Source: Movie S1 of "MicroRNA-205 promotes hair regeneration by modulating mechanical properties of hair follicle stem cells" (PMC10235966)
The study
The authors use intravital two-photon imaging of skin in living, anaesthetised mice, with stiffness measurements and gene expression analysis, to study the mechanical properties of the hair follicle stem cell compartment. This compartment comprises the bulge, which holds the stem cells (HF-SCs), and the hair germ (HG), a small group of progenitors at its lower end.

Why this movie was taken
It is part of the basic description of untreated follicles in telogen, the resting phase of the hair cycle (first telogen, about postnatal day 22). The mouse is Krt14-H2b-GFP: nuclei of all epithelial cells carry H2b-GFP (shown in white/grey). Single panel, 3D view of one follicle inside a bounding box. The red dotted line is a constant outline around the HF-SC and HG compartments; the yellow dotted line and green arrowheads mark the bottom of the HG. Frames about 6 min apart, for about 3 h 49 min (clock printed, h:min:s). Scale bar 20 µm.

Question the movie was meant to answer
How do the size, shape and cell positions of the bulge and the HG behave over several hours in telogen?

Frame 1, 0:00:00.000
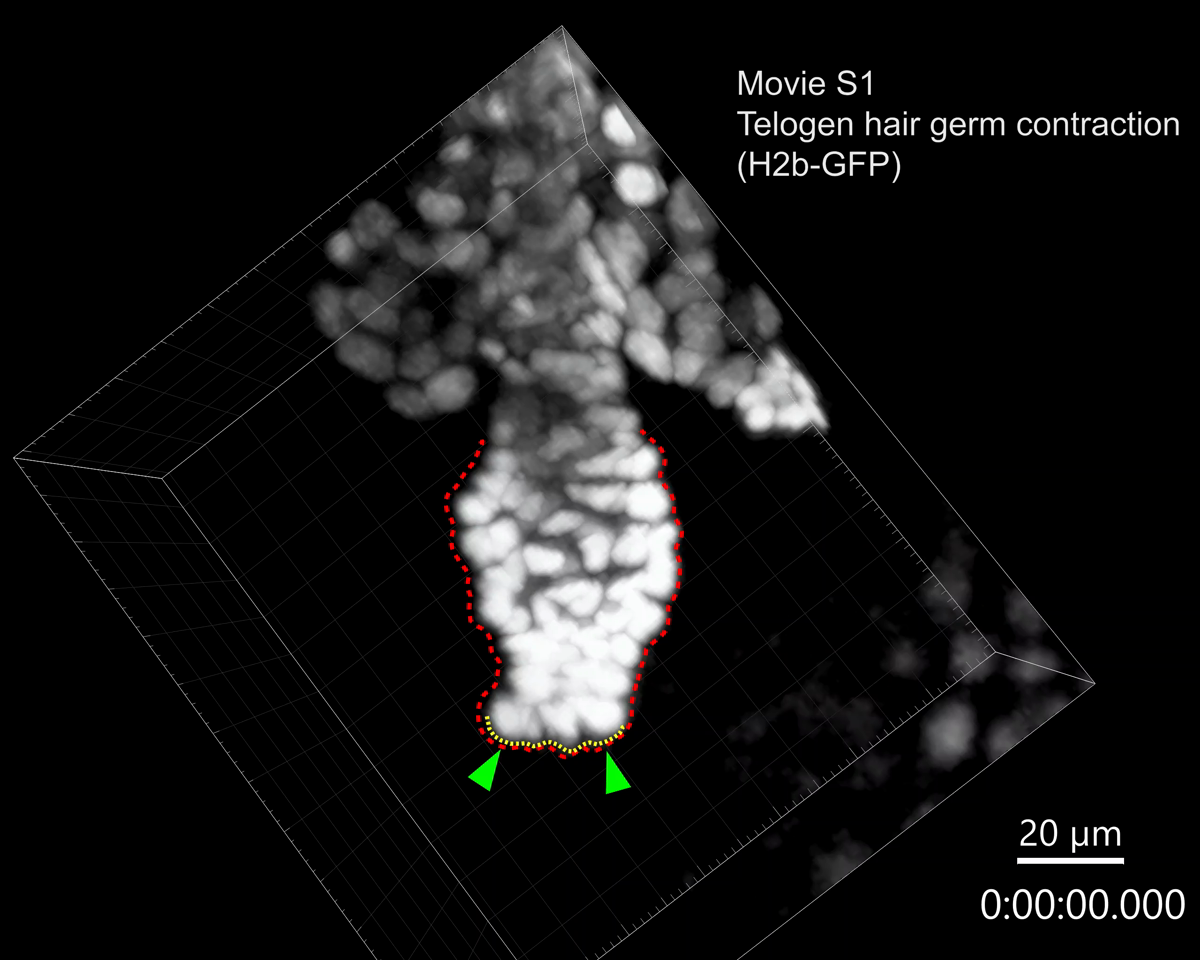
The lower part of a resting hair follicle is a stem cell reservoir poised for the next growth cycle. The bulge houses quiescent HF-SCs around the old hair shaft, and beneath it the hair germ (HG) sits on the dermal papilla, a mesenchymal signalling centre that is unlabelled here. From other work, papilla signals activate HG progenitors first at anagen onset and bulge cells later. Telogen is therefore quiet in terms of division, but that does not make it mechanically still: epithelial cells carry actomyosin and adhere to one another and to a basement membrane. The experiment asks whether the two compartments hold their shape and cell positions over hours, with the constant outline as reference and the movie's own title pointing to HG contraction.

At the start, the follicle has the short telogen form. Bulge nuclei form a wide sleeve with gaps between them, while HG nuclei are packed into a compact plug about 25 µm across with a broad, flared base, probably where it meets the papilla. The larger, dimmer nuclei flanking the upper follicle are probably sebaceous gland cells. I see no clear mitotic figures, which fits quiescence. H2b-GFP reports nuclei only, so membranes and myosin must be inferred.

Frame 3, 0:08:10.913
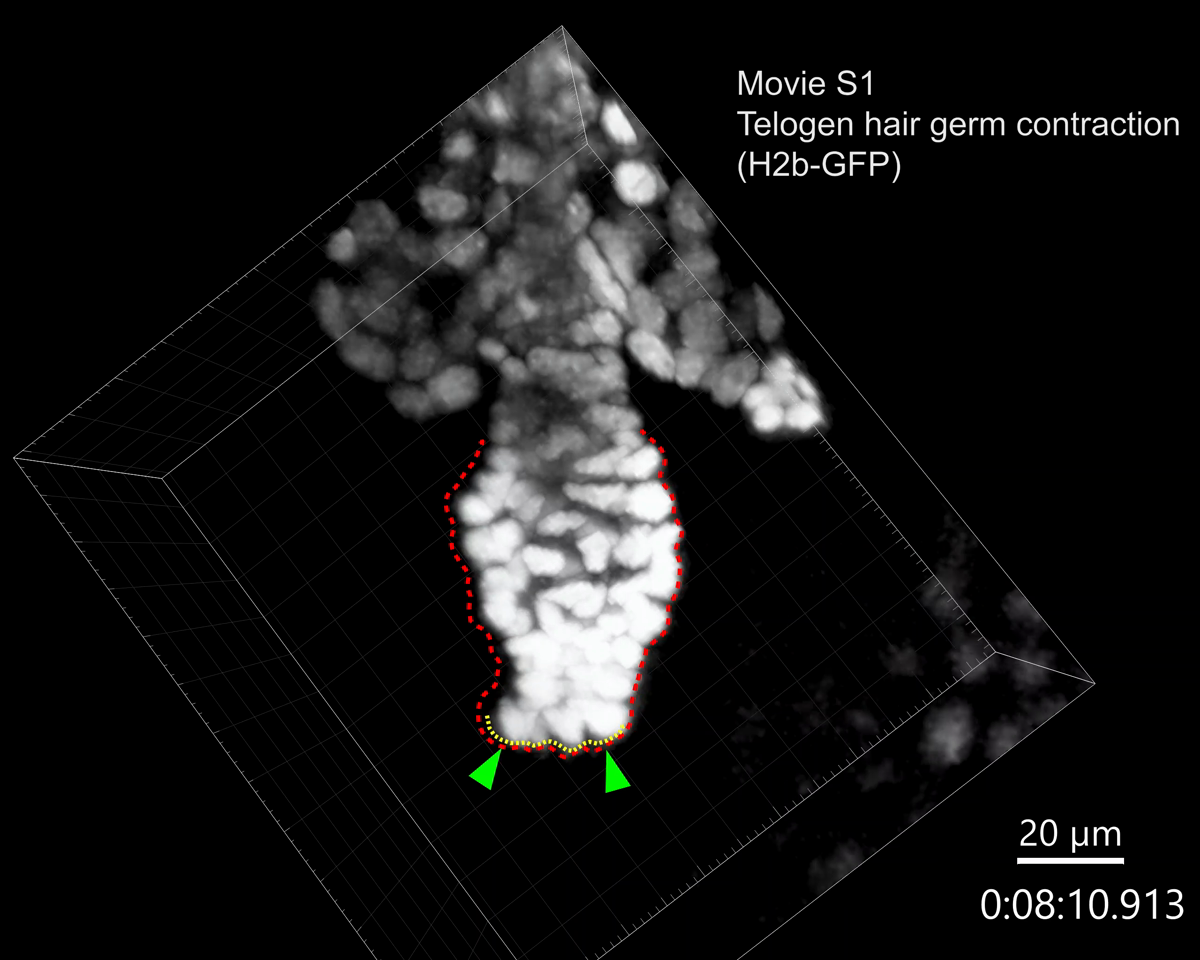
The bulge keeps its arrangement while the HG swings as a unit at the lower end of the follicle. Bulge HF-SCs stay beside the same neighbours and shift by only about 0.2 µm, as expected of quiescent cells held by adhesions and basement membrane. HG nuclei move together roughly 0.6 µm away from the bulge and 0.8 µm sideways, so one corner of the flared base now sits 1–2 µm inside the outline while the opposite corner and lower edge edge slightly past it.

The base moves down, not up, so this is not contraction. A small tilt this fast, with no division or cell loss, would fit the soft tissue around the papilla settling or being pulled, or HG cells briefly lengthening; nuclei alone cannot separate these. The first four minutes repeat the same volume, so the shift rests on one new time point. Shortening would have to show as a sustained rise of the base relative to the bulge.

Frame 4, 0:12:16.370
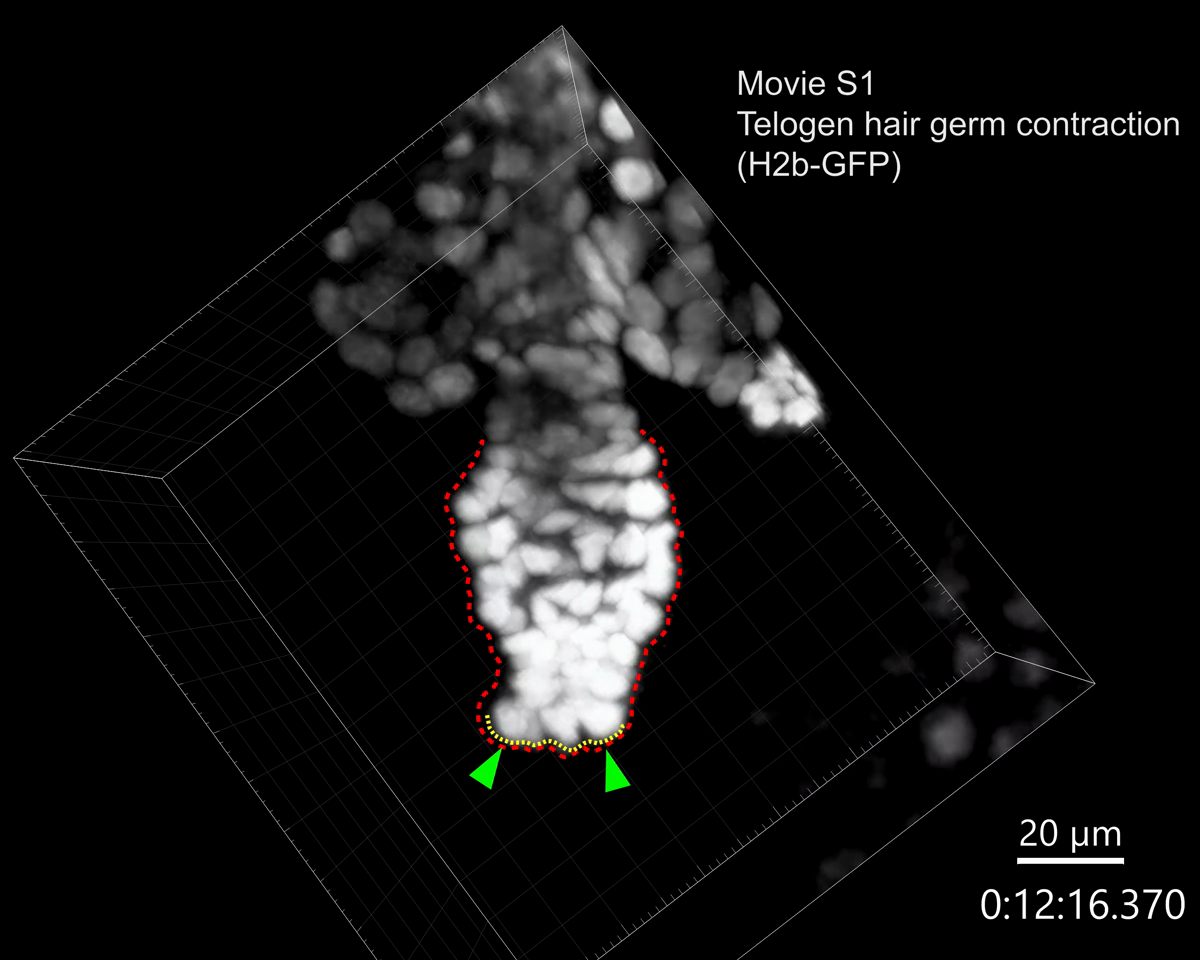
The follicle moved as one piece over these four minutes, and neither compartment changed shape clearly. Bulge HF-SCs, HG progenitors and the probable sebaceous cells above them all shifted by about 1 µm or less in roughly the same direction, back against the earlier lean. The HG corner that had seemed to retreat moved with them and partly closed its gap to the outline, so the earlier inward shift was probably mostly drift of the whole tissue, perhaps from breathing or slow settling of the skin, rather than HG tension.

The HG base rose by no more than about half a micrometre, and the upper follicle rose about as much, so this is not yet contraction. Bulge nuclei keep the same neighbours and gaps, and I see no division. This is consistent with a quiescent, well-anchored epithelium. Real HG shortening would have to show as the base moving relative to the bulge, not just to the fixed outline.

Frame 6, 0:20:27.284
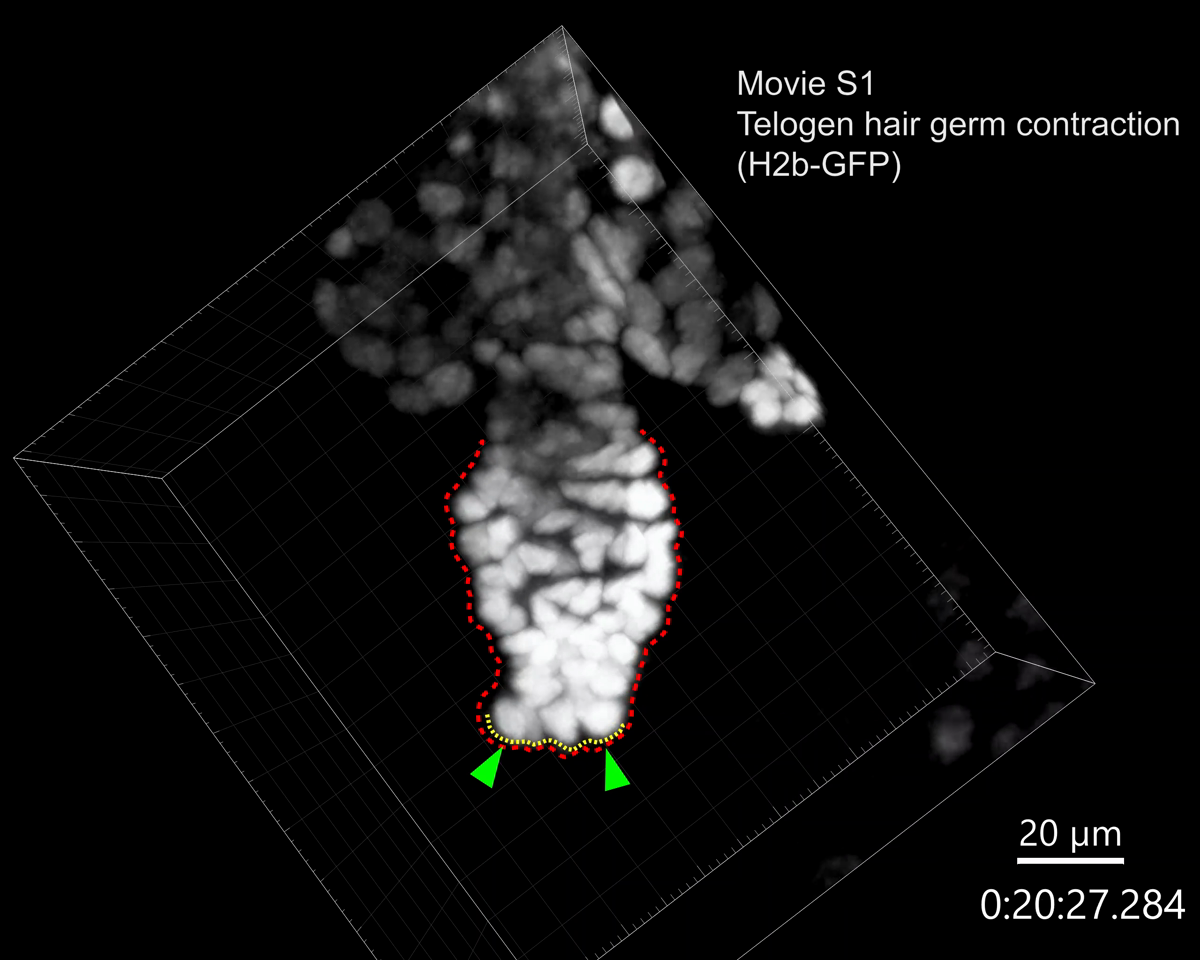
Neither compartment changed shape over these eight minutes: the bulge and HG are holding their form, and any tension in the HG is not yet shortening it. HG progenitors remain a compact plug with its base along the marked boundary, and the distance from that base to the lower bulge has not measurably changed. Bulge HF-SCs keep the same neighbours, and the elongated nuclei across the upper bulge keep their orientation. I see no mitotic figures or missing cells.

Such stability fits quiescent cells held by adhesions and basement membrane, although nuclei alone cannot distinguish relaxed cells from cells under balanced tension. The first half adds little independent evidence, because its two time points look identical and may show the same acquired volume. Nuclei in the upper follicle and in separate distant tissue then dim together, more likely from a slight change in imaging depth than from loss of H2b-GFP.

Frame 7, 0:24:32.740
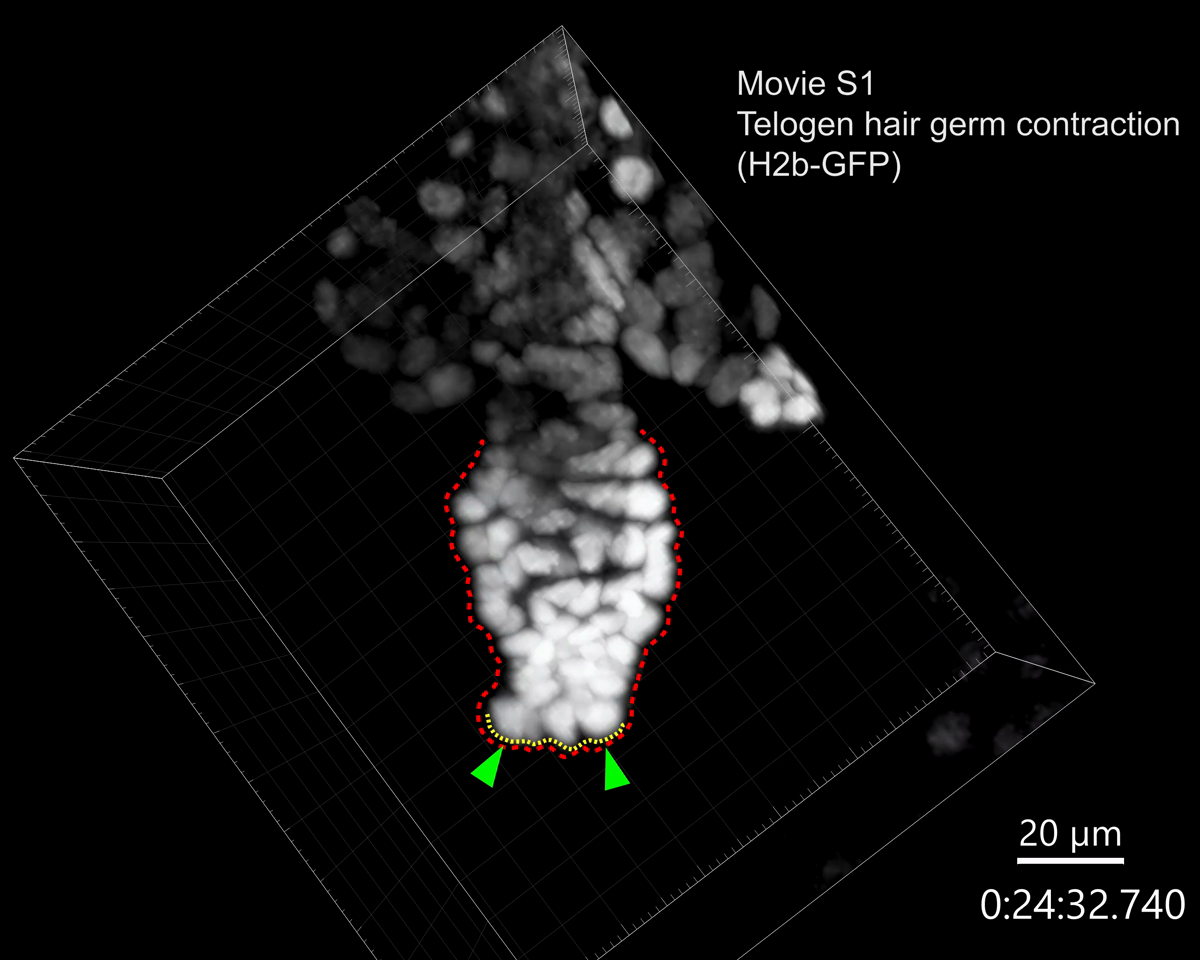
The bulge and HG still hold their shape: over these four minutes neither compartment visibly shortened or narrowed. The HG base stays on its marked boundary and keeps its distance from the lowest bulge nuclei, so any tension in HG progenitors remains balanced, probably by adhesion to neighbours and basement membrane and by the papilla below.

In the bulge, the paired elongated nuclei lying across the upper part, the large bright nucleus at its margin and the gaps between cells all match one to one, so HF-SCs have not exchanged neighbours. Nuclear outlines are crisper here, and the nuclei I can resolve still look like interphase nuclei, without condensed chromosomes or separating pairs, as expected in telogen.

The probable sebaceous cells on one side look fainter but remain in place; because the sharpness changed too, this is more likely optical than a loss of H2b-GFP or cells.

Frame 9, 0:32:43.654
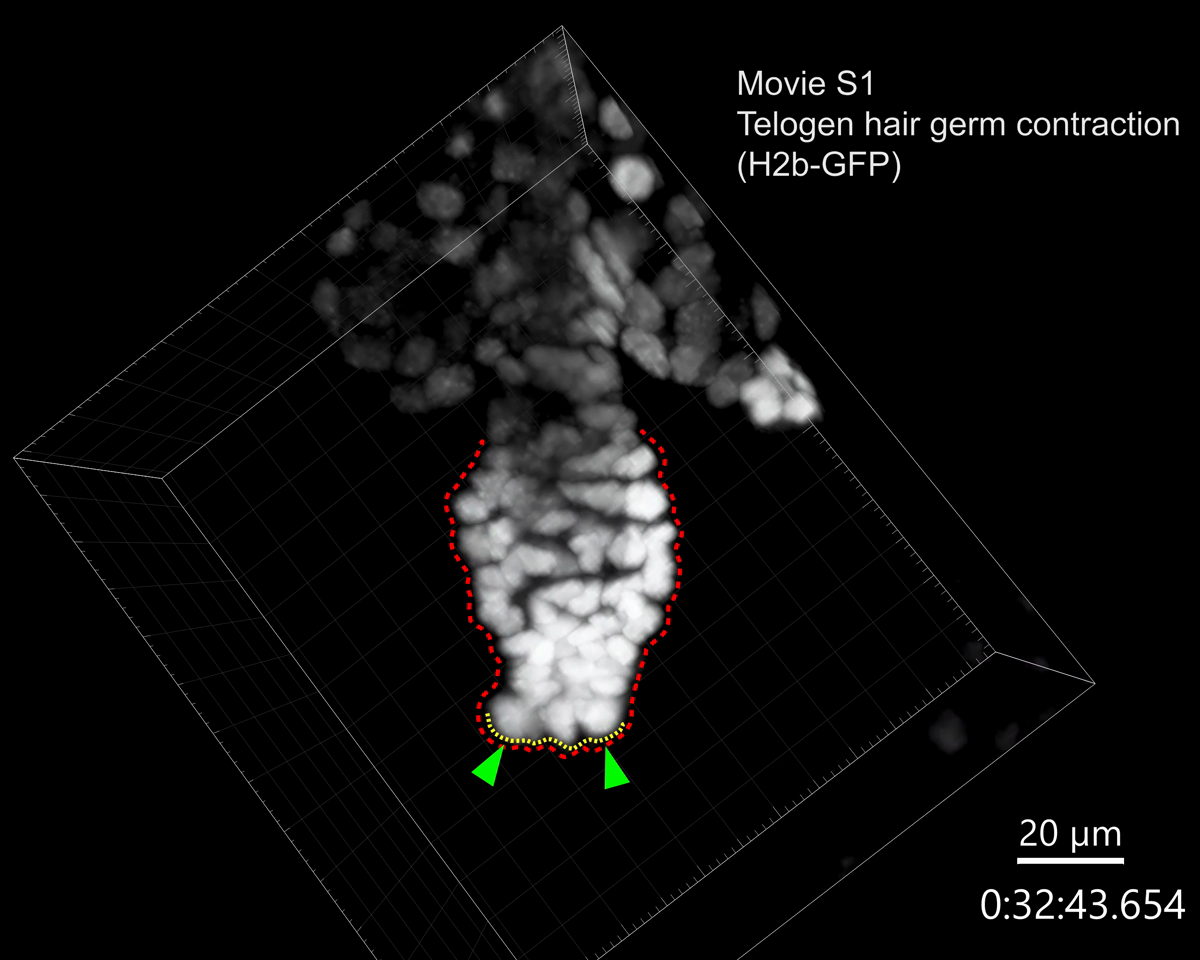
The HG and bulge remain mechanically steady: after about half an hour, neither compartment has clearly shortened or narrowed. HG progenitors still fill the plug down to the marked base, and their distance from the lowest bulge nuclei is unchanged within what I can resolve. Bulge HF-SCs keep their neighbours and gaps, and no nucleus looks mitotic. If HG cells are generating tension, adhesion and the surrounding matrix are probably still balancing it, or the tension is too weak or too slow to show yet.

The first four minutes look like a repeat of the same volume, so they are not independent evidence of stability. Afterwards, several probable sebaceous nuclei become crisper again in the same positions, supporting the view that their earlier fading was optical. Nuclei in the separate distant tissue fade at the same time, again more likely from a change in imaging depth than from cell loss.

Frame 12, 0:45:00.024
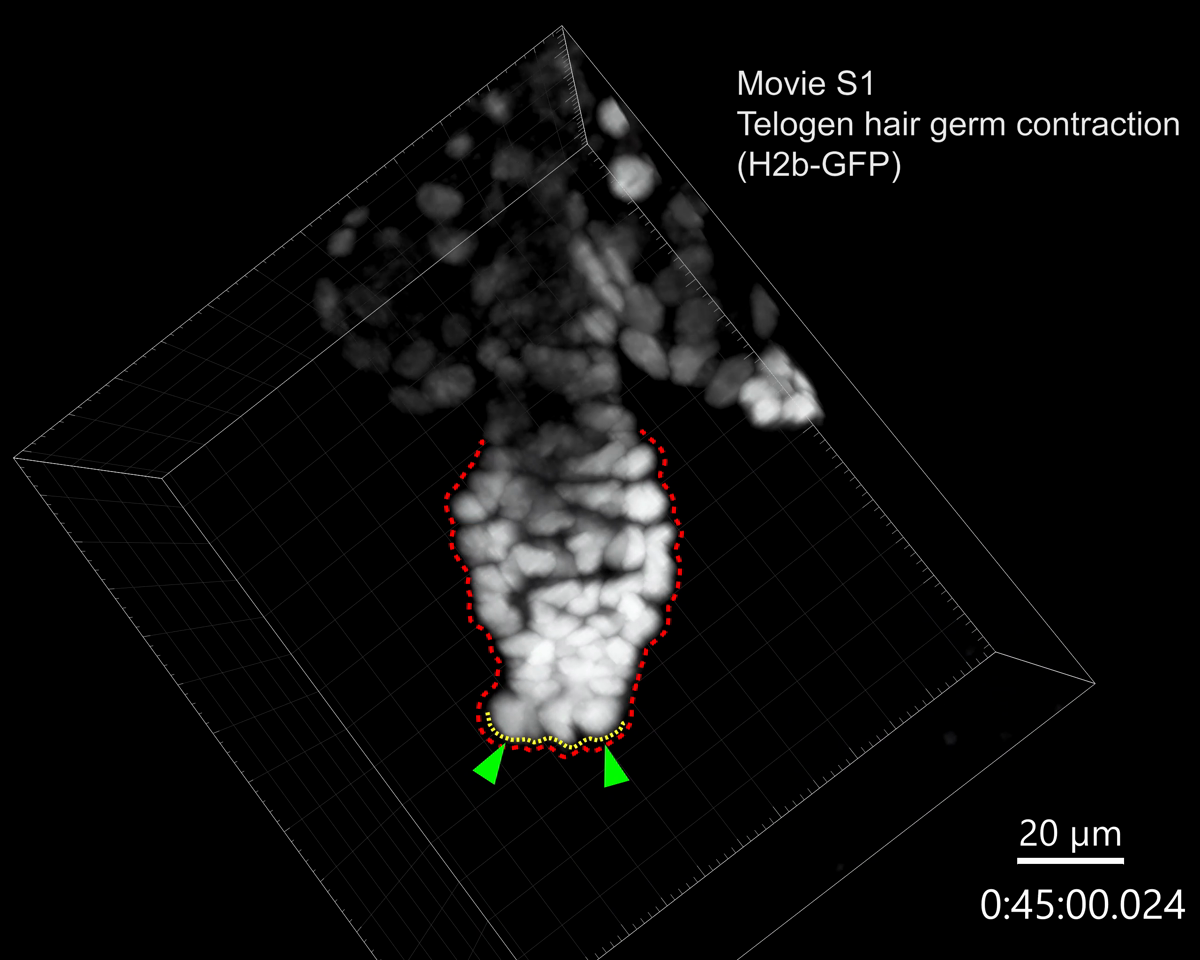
The HG has begun to shorten very slowly, while the bulge keeps its form. The step since the previous time point is too small to judge, but compared with 0:12 the marked base and the lower HG nuclei now lie roughly half a micrometre closer to the bulge, so HG progenitors are being drawn or pushed upward at under a micrometre per hour. The marked boundary rises with them and no longer overlies the constant outline. The HG has not narrowed beyond the slight tightening expected as the signal dims.

Bulge HF-SCs keep their neighbours, and the elongated nuclei across the upper bulge keep their orientation. I see no mitotic figures. Faint nuclei in the upper bulge, neck and distant tissue faded together, so a change in imaging depth probably removed overlying signal.

A slow rise against a still bulge would fit weak, sustained tension in the HG or pressure from the papilla; nuclei alone cannot show which.

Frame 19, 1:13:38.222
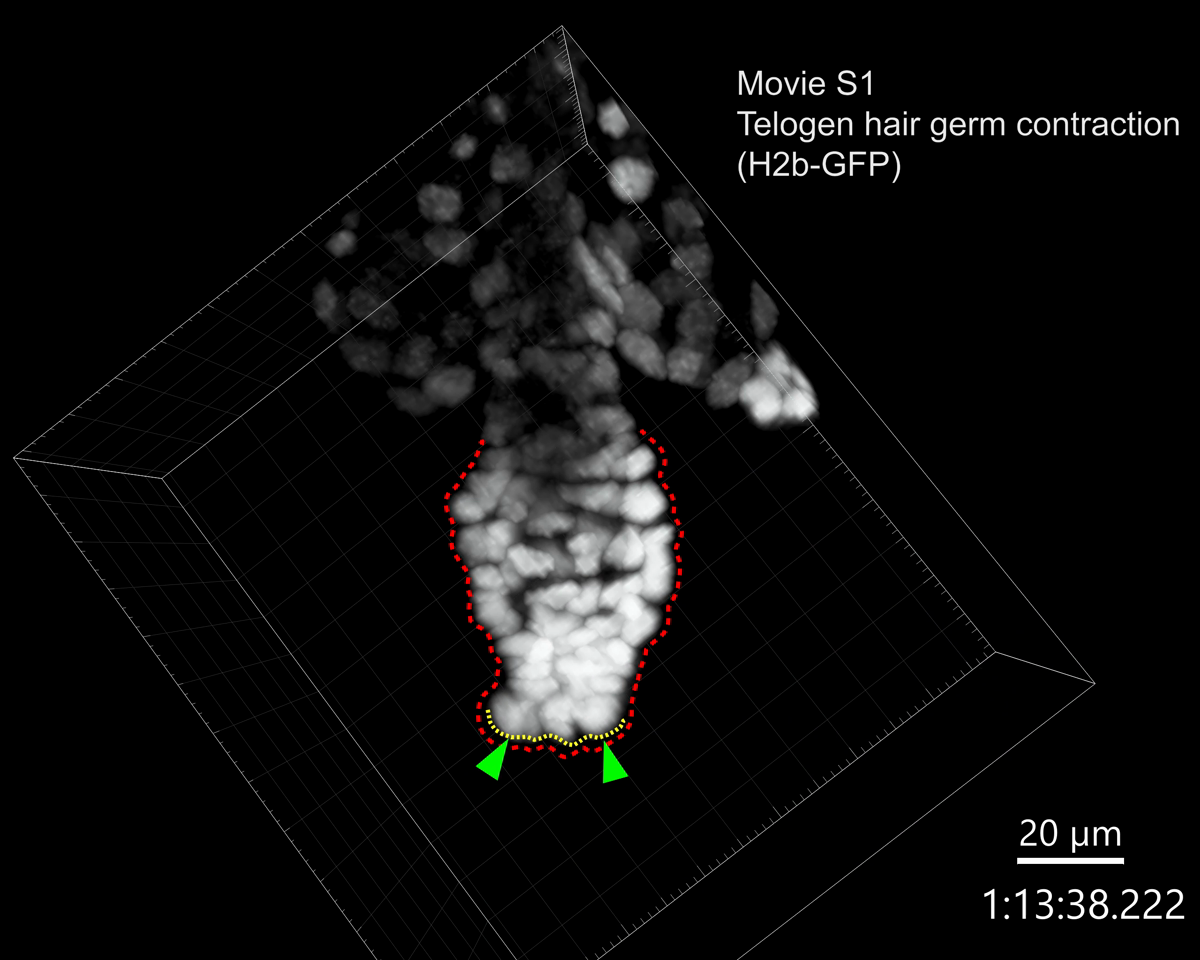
The HG keeps shortening slowly, while the bulge stays fixed. Over these 29 minutes its base rose by roughly half a micrometre, bringing the total to about 1 µm relative to the bulge, and the marked boundary has pulled clearly away from the constant outline. The large marginal HF-SC nucleus and the gaps across the mid-bulge stayed at the same height, so this is not the whole follicle drifting. The rise is gradual, with no single moment of contraction, and the flanks have not narrowed.

HG progenitors could be pulling the base up through actomyosin tension, or the unlabelled papilla could be pushing it; H2b-GFP cannot separate these. I see no division or cell loss, so changes in cell shape or packing are more likely than turnover: rows of HG nuclei sit closer together along the follicle axis while the same surface nuclei remain recognisable. Bulge HF-SCs keep their neighbours, which fits a more mechanically stable compartment.

